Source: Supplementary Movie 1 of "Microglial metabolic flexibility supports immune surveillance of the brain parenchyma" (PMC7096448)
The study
The authors ask which nutrients microglia, the immune cells of the brain, use. They lower or remove glucose in living mice and in brain slices and image the cells by two-photon microscopy.

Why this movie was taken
It is the in vivo low-glucose test. Cortical microglia of an anaesthetised adult CX3CR1 EGFP/+ mouse are filmed through a cranial window; EGFP, shown in white, marks microglia. Single panel, after an opening text card; images are projected z-stacks (40-50 µm thick, about 100-200 µm below the cortical surface). One frame per minute, 100 min in all. Insulin (5 U/kg) is injected at minute 15 to lower blood glucose, and a focal laser lesion is made at minute 75 (times from the card; the main text places lesions 75 min after insulin). A blue label reads "Insulin-induced hypoglycemia". The lesion itself is autofluorescent, so brightness there is not only EGFP. No scale is known.

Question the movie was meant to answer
How do the microglia and their processes behave before and after insulin, and after the laser lesion?

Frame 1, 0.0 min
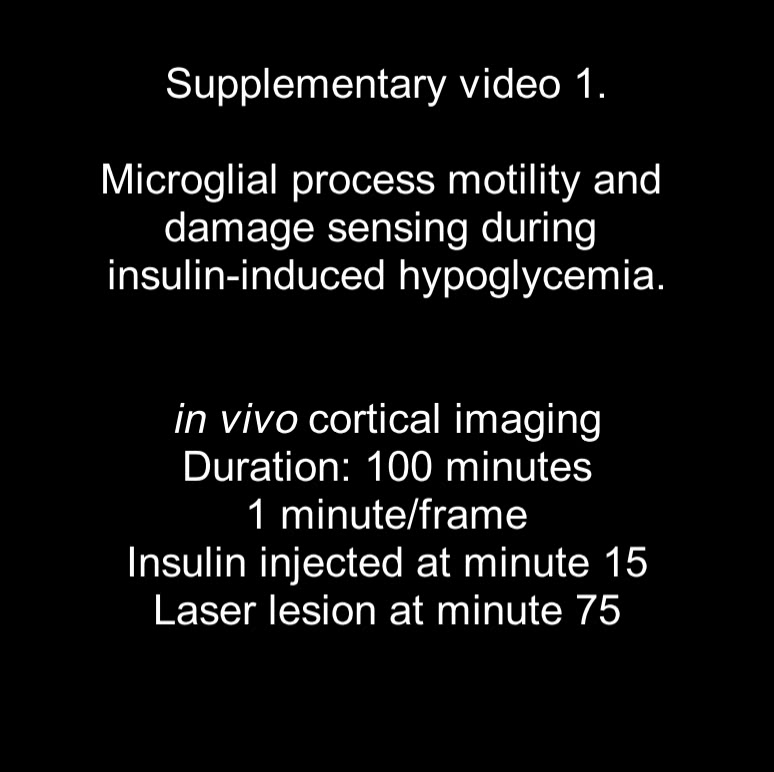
Microglia, the brain's resident immune cells, tile the cortex, each holding its own territory with a small soma and fine branched processes. In healthy brain, the soma stays largely in place while actin-driven process tips extend and retract over minutes, sampling synapses, vessels and extracellular fluid. When tissue is injured, leaked ATP and its product ADP act on microglial P2Y12 receptors and draw nearby processes onto the damage, usually within tens of minutes, walling it off before any cell body needs to move.

Both surveillance and this directed response require ATP for actin turnover, membrane traffic and ion pumping. Insulin will drive glucose into muscle and fat and suppress its release from the liver, lowering the supply from blood to brain. The experiment therefore asks whether microglia keep surveying, and can still converge on a laser lesion, when glucose is scarce. If they do, they may be burning another fuel or living on residual glucose; slowing or retraction would suggest an energy shortfall, though neuronal or vascular changes could contribute.

This frame is only the text card, with insulin at minute 15 and the lesion at minute 75, so it shows no cells, and the microglia's baseline state remains to be seen.

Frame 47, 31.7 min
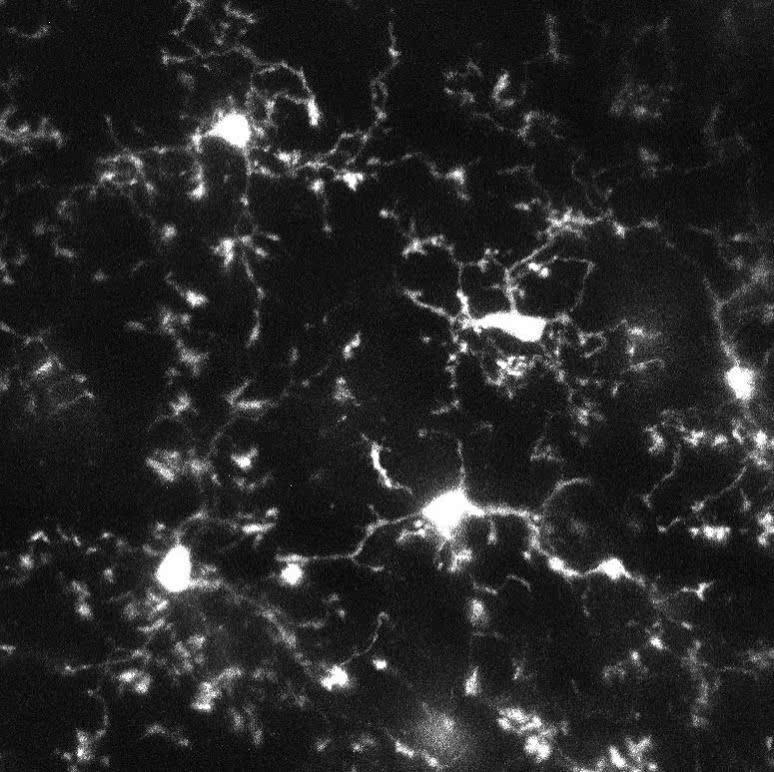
The microglia are alive and ramified, spread through the cortex in the surveying form expected of cells not reacting to local damage. About five somata lie well apart, each sending out a few primary processes that divide into thin, irregular branches reaching toward neighbouring territories. Many branches carry thickened or tufted ends, probably the actin-rich tips that do the sampling. One process of the lower central cell curves around a dark, rounded space, perhaps an unlabelled neuronal body. EGFP fragments without a visible soma are probably branches of cells above or below the imaged slab, rather than broken processes.

No processes have converged on a common point, and the arbors show no wholesale retraction. The hypoglycemia label is absent, and the derived time probably includes frames of the opening card, so this is likely still the pre-insulin baseline. With no earlier image of these cells, their motility cannot yet be judged.

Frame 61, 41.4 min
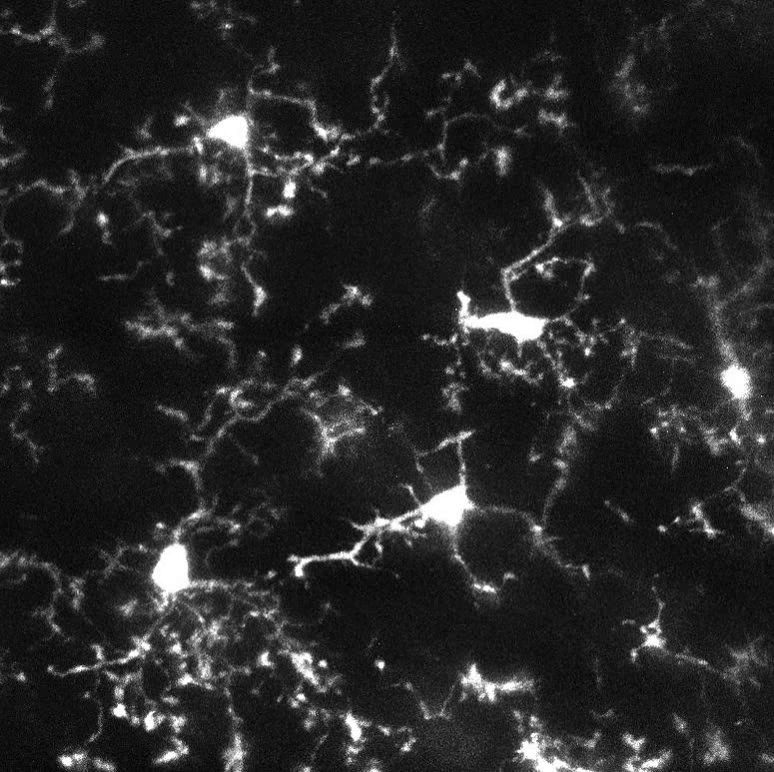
The microglia are surveying actively: their somata hold position while fine branches are rebuilt within minutes, giving the motility baseline that was missing. About a third of the bright branch area changes between successive one-minute images, with gains and losses spread over all arbors. In the lower central cell, the process facing the lower-left microglia sprouts short side branches, a short process near the soma withdraws, and another branch above it forks and spreads. This simultaneous gain and loss probably reflects local actin assembly and disassembly, redistributing membrane and cytoplasm rather than retracting the whole arbor.

The same cell's process on the other side dims along its whole length and loses its swollen outer end. Its soma cross-section also shrinks by about a fifth and the out-of-focus glow below it fades, so this side of the cell is probably slipping out of the imaged slab, and the loss cannot be counted as retraction. The lower-left cell's fuller arbor may have the same cause.

No shared target draws the processes together. The hypoglycemia label is still absent, so this is probably normal glucose-supplied surveillance.

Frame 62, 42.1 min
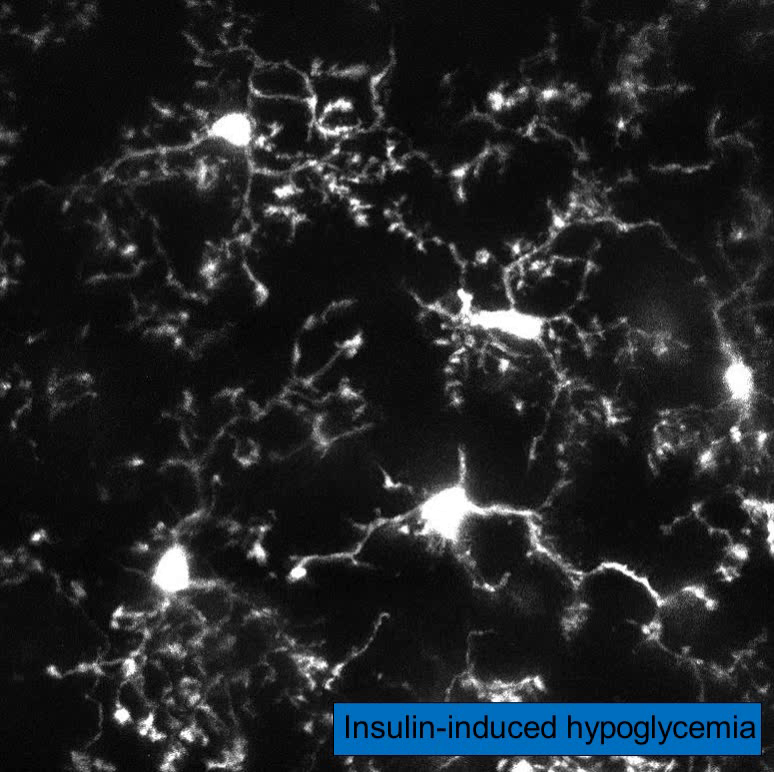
The microglia enter the insulin period still ramified, all five somata in place, with no sign of energy failure. Glucose cannot yet have fallen far, because injected insulin takes tens of minutes to lower it, so this frame is effectively the starting point for hypoglycemia rather than a response to it.

The lower central cell now shows a thick, continuous process toward the lower-right fragment, while its upward branch is a stub and its opposite process has few side twigs. It resembles itself ten minutes earlier more than one minute earlier, and its soma cross-section is over a third larger. The imaged depth was therefore probably reset during the injection, bringing a sunken process back into view, which explains most of the change in this cell better than sudden growth. The upper-left cell's new tufts and cup-shaped ending could be real remodelling during a pause, or branches from another depth.

I earlier assigned soma-less fragments to cells outside the slab; this one probably belongs to the central cell, although projection could merge neighbours.

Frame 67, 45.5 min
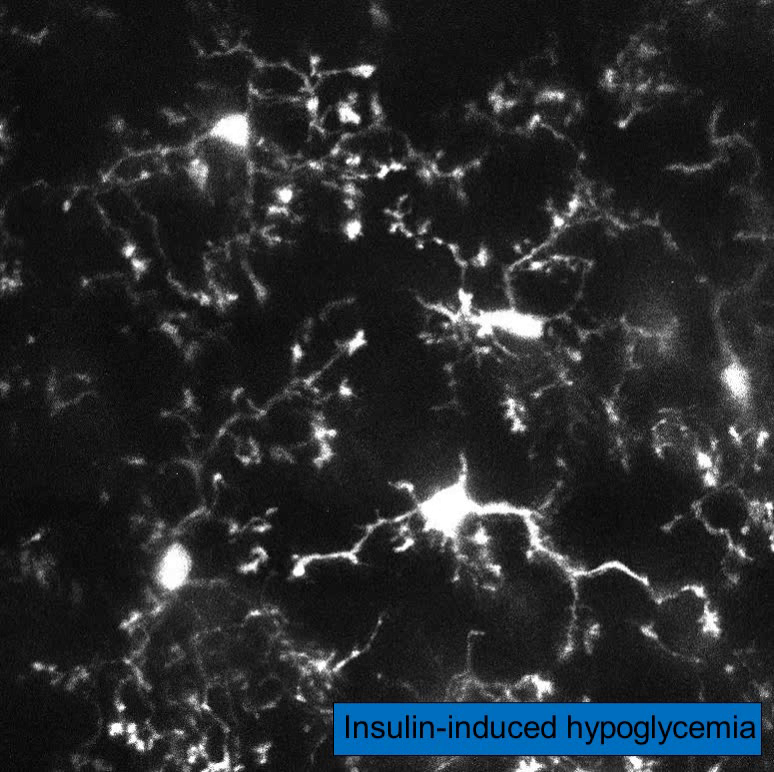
The microglia keep surveying in the first minutes after insulin, extending some branches while withdrawing others, so process motility clearly does not stop. At one frame per minute, this interval covers about five minutes, and blood glucose has probably only begun to fall.

The lower central cell shows the exchange best. At the far fork of its long process, one arm elongates, hooks over and gathers into a bulbous tip, while the connection to the other arm thins and disappears within about two minutes, leaving that arm apparently detached. Nearer the soma, a side branch then pushes out into a straight process, and a tuft forms just beneath the cell body. The main trunk and soma stay put, as expected if actin turnover is concentrated in the finer branches.

The lost connection weakens my assignment of the lower-right fragment to this cell; it may be a neighbour's overlapping branch. The lower-left arbor looks sparser, but the last frame's poorer contrast could hide fine processes, so this is not evidence of energy-starved retraction.

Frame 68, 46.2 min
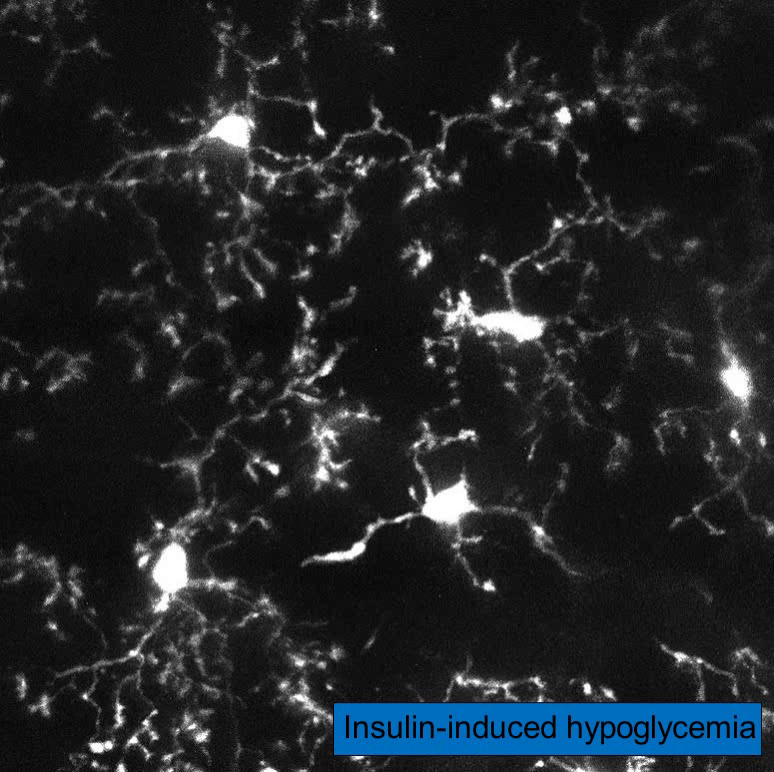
The microglia remain richly branched under insulin, with no general loss of arbor. All five somata stay put, but branches differ across the whole field, too much for one minute of growth. The imaged depth has probably shifted: the lower central cell now matches its own late-baseline appearance, nine recorded minutes ago, better than its appearance one minute ago. The whole-field match across those nine minutes is nearly what uninterrupted surveillance gives, so a long unrecorded gap is unlikely.

The lower central cell's long process looks thin again and its hooked outer arm is out of sight, while the forked branch above the soma and the thin, bulb-tipped one below, both present before insulin, are back in view. These are mostly old branches seen at another depth, neither new growth nor retraction. Its opposite process carries a thickened, tapering outer segment that it lacked before, perhaps cytoplasm collecting there, which would be real remodelling. The upper central cell's branches near one end appear as a dense tuft.

The lower-left arbor is fuller and sharper again, supporting the view that its earlier sparseness was not lasting retraction.

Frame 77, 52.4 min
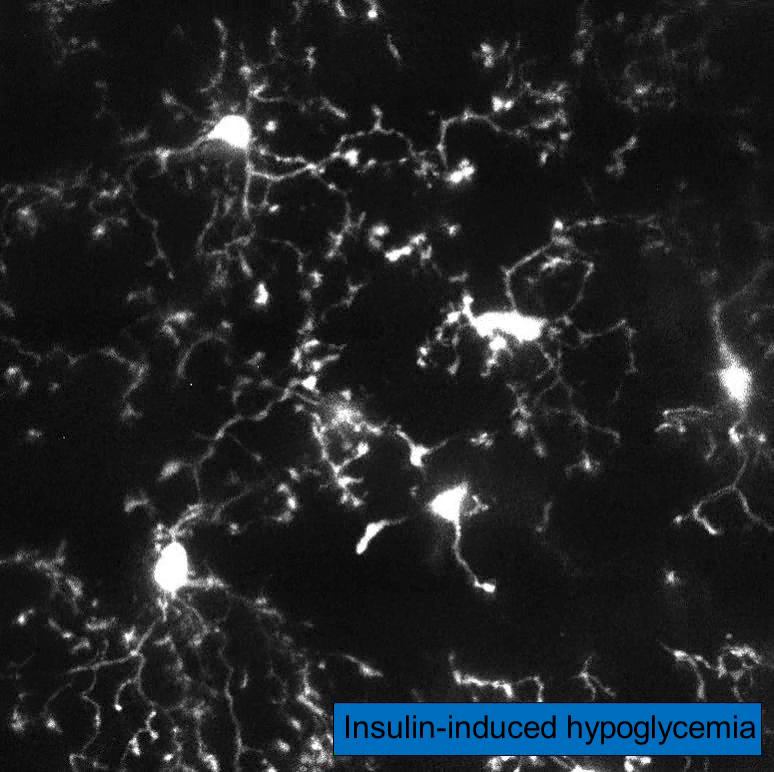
The microglia keep remodelling roughly nine minutes further into the insulin period, and the effect is still uneven between cells, not a shared shutdown. The lower central cell changes most. Its process facing away from the lower-left microglia fades away, while its upper branch lengthens and thickens toward a neighbouring tangle of branches. The base of that branch then vanishes at the end, leaving a swollen fork apparently cut off from the soma. Its opposite process loses its link in the same way, and a bulb-tipped projection on the soma grows and withdraws within minutes.

Real severing of two processes is unlikely. Both links more probably thinned below detection or left the imaged slab, since this soma also looks smaller and a blurred glow, perhaps an out-of-focus cell, brightens nearby.

The upper central cell meanwhile pushes a blunt protrusion from beneath its soma, then shortens it, as its dense tuft opens into separate branches. Its neighbours stay well ramified, arguing against general energy failure so far.

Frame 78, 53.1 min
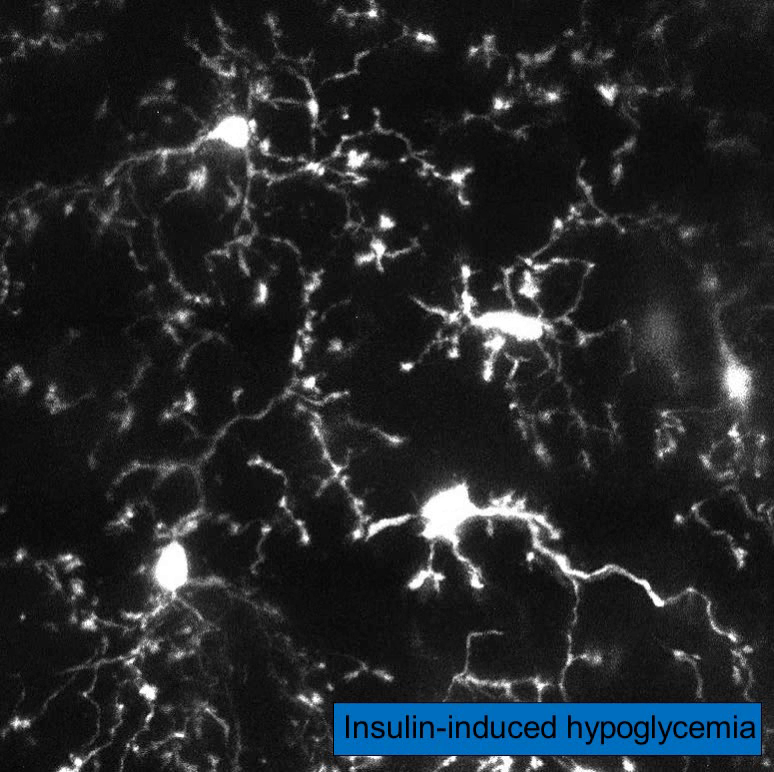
The microglia have kept their full arbors under insulin. In the lower central cell, a thick process runs unbroken from the soma away from the lower-left microglia, splitting into a long outer arm and a descending branch, and the process opposite nearly rejoins the soma. No microglia could rebuild that much in about a minute. This cell now resembles itself about twelve recorded minutes earlier, soon after the label appeared, more than it does its previous image, so the imaged depth was probably reset. The apparent fading and cut-off processes in my last note were therefore mostly branches slipping out of the slab, not retraction. The recovered trunk also favours my first assignment of the lower-right fragment to this cell.

The swollen fork above this soma and the blurred glow beside it have gone, so both probably lie at the other depth. The fork had run unbroken from this soma for several minutes, so it was this cell's own branch.

The upper central cell's cluster now reads as separate, bulb-tipped branches, and its blunt protrusion is longer. These could be real remodelling, but the depth change prevents a rate estimate. The somata hold position, with no sign of energy collapse.

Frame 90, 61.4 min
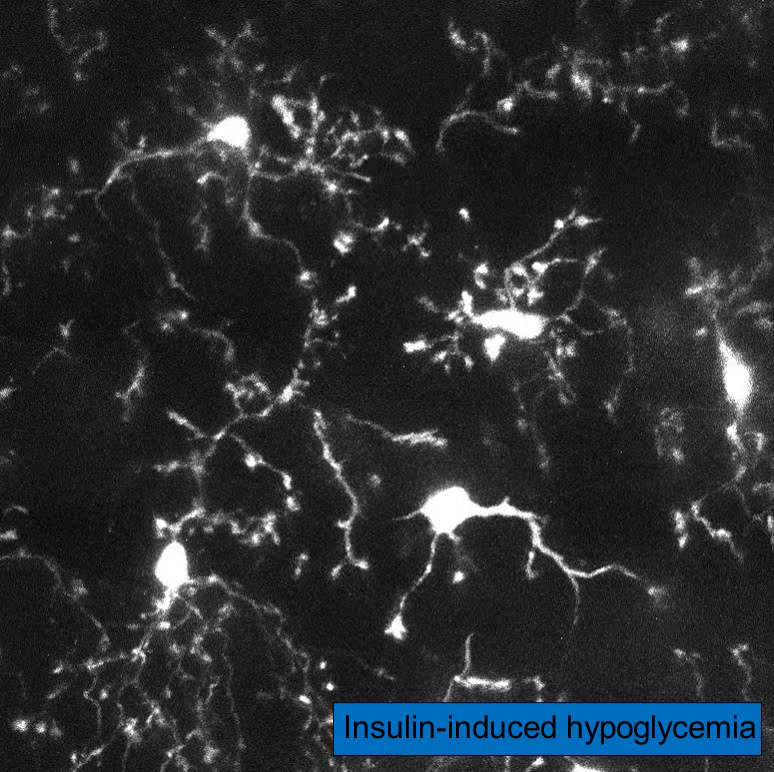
The microglia keep surveying about half an hour into the recorded insulin period, when blood glucose has probably fallen substantially. The steady changes between neighbouring images make real remodelling likelier here than in the earlier jumps, and the arbors turn over each minute about as much as before insulin.

In the lower central cell, one process beneath the soma trades its short forked end for a long shaft with a swollen tip, while its sibling withdraws. The process facing the lower-left microglia meets a neighbouring branch, then draws back to a thin spike as that branch's end turns away and lengthens. This could be the contact repulsion thought to keep microglial territories apart, though projection cannot prove they touched. The trunk also sheds side twigs.

The upper central cell replaces a long thin process with short, bulb-tipped branches, and the upper-left arbor becomes more tufted. The far arm of the central trunk fades in its middle stretch before its tip disappears, so it is probably dipping out of the slab; a withdrawing process would normally lose its tip first. Continued extension argues against energy failure, though net arbor change is uncertain.

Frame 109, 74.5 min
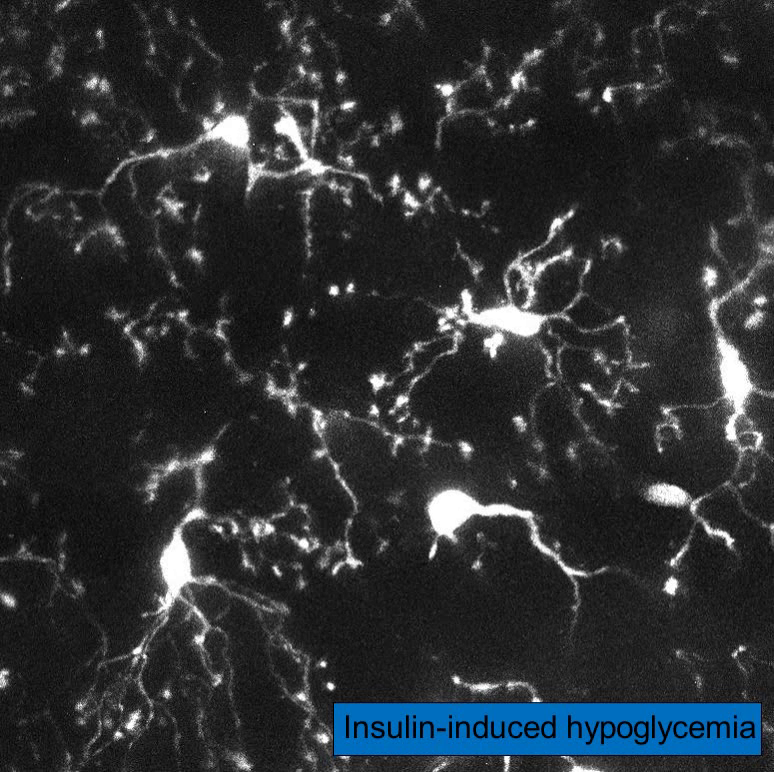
The microglia are still surveying about three-quarters of an hour into the recorded insulin period, by redistributing their arbors, not shutting down. The upper central cell lengthens its short, bulb-tipped branches step by step into two long shafts, and sends a fine beaded process into the gap beneath the upper-left cell. That sustained growth needs ATP, so some fuel must remain, whether residual glucose or an alternative.

A branch in the midfield bends down until its tip reaches the lower central soma, stays a few minutes, then withdraws, perhaps a brief contact between cells. The lower-left cell withdraws its long upper process to a short fork. The upper-left cell loses its long descending process, and part of its fine tuft gathers into a bright swelling beside the soma. The lower central cell keeps its trunk, but its swollen-tipped process becomes beaded and shrinks to a stub while others grow, so this looks like local withdrawal. Its far arm stays faint, which depth drift could explain.

A smooth oval body appears beside the right-hand cell in the last image only, possibly a CX3CR1-positive monocyte passing in a vessel. No processes converge on it, and the lesion is probably still ahead.

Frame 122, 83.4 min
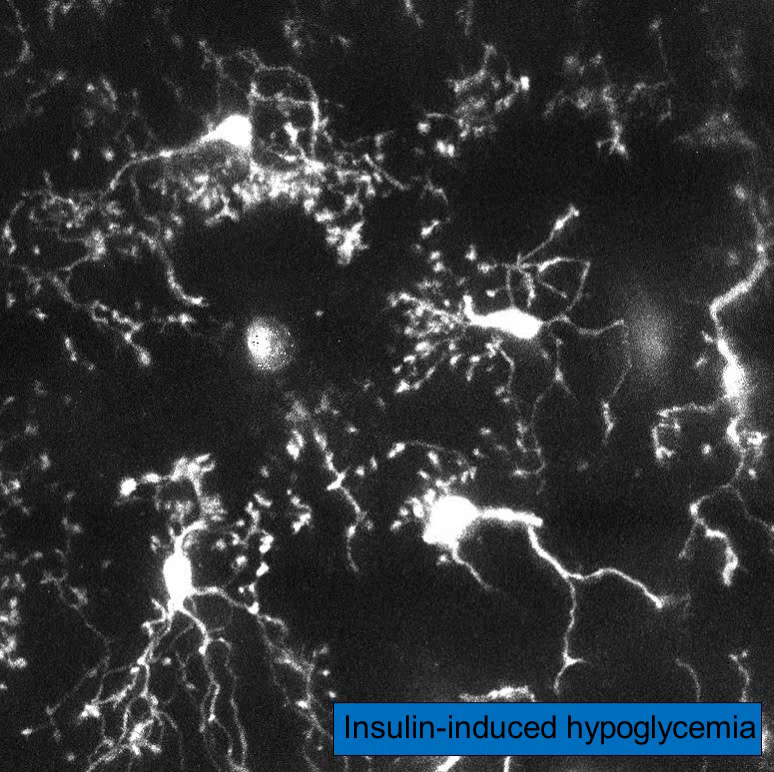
The microglia have detected the laser injury and are polarising toward it, despite about an hour of presumed low glucose. The lesion, a speckled autofluorescent spot, lies between the arbors and appears in the last recorded step. In that step, the surrounding cells sprout bulb-tipped branches on the sides facing it. The upper central cell replaces its long, thin process toward that site with a fan of short ones, the lower central cell grows a tuft opposite its persistent trunk, and the upper-left arbor forms a dense front. This directionality fits leaked ATP/ADP acting through P2Y12, which directed motility needs but surveillance does not (PMC5783715), though the movie does not test that. Arbors far from the lesion changed about as much in this step as they usually do in four minutes, so recording probably paused briefly. A dark gap still surrounds the injury: the response has started, but containment has not.

Before the lesion, surveillance continued. The lower central cell's far arm returned during a field-wide jump with an enlarged soma cross-section, so it had probably left the imaged depth and was never lost, removing the evidence for local stress. The smooth oval body had gone within one minute, supporting a cell passing through a vessel.

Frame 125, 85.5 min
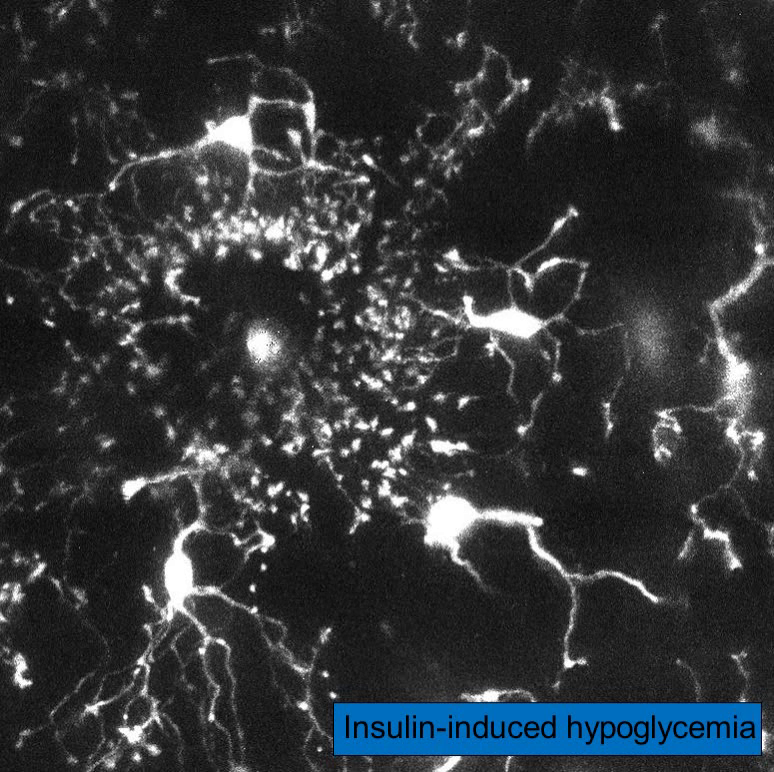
The microglia are now driving their processes onto the injury as a converging front, advancing in each of the three one-minute steps. The upper-left cell's dense band of bulbous tips moves closer to the lesion, leaving thin shafts behind it. The upper central cell's fan leaves its soma's vicinity and spreads toward the damage, while the lower central cell's tuft breaks into scattered tips that join this front. Many tips look detached, but they probably remain tethered by shafts too fine to detect.

Branches from beyond the upper central cell also stream inward, suggesting that the signal reaches past the nearest cells. Somata stay put, and the lower central trunk and far-right cell change little, so the response is polarised rather than whole-cell migration. These steady steps settle my earlier doubt about speed. Such growth needs ATP, so usable fuel remains despite presumed hypoglycemia. The front is closest below the lesion, but a dark gap persists above it: containment is incomplete.

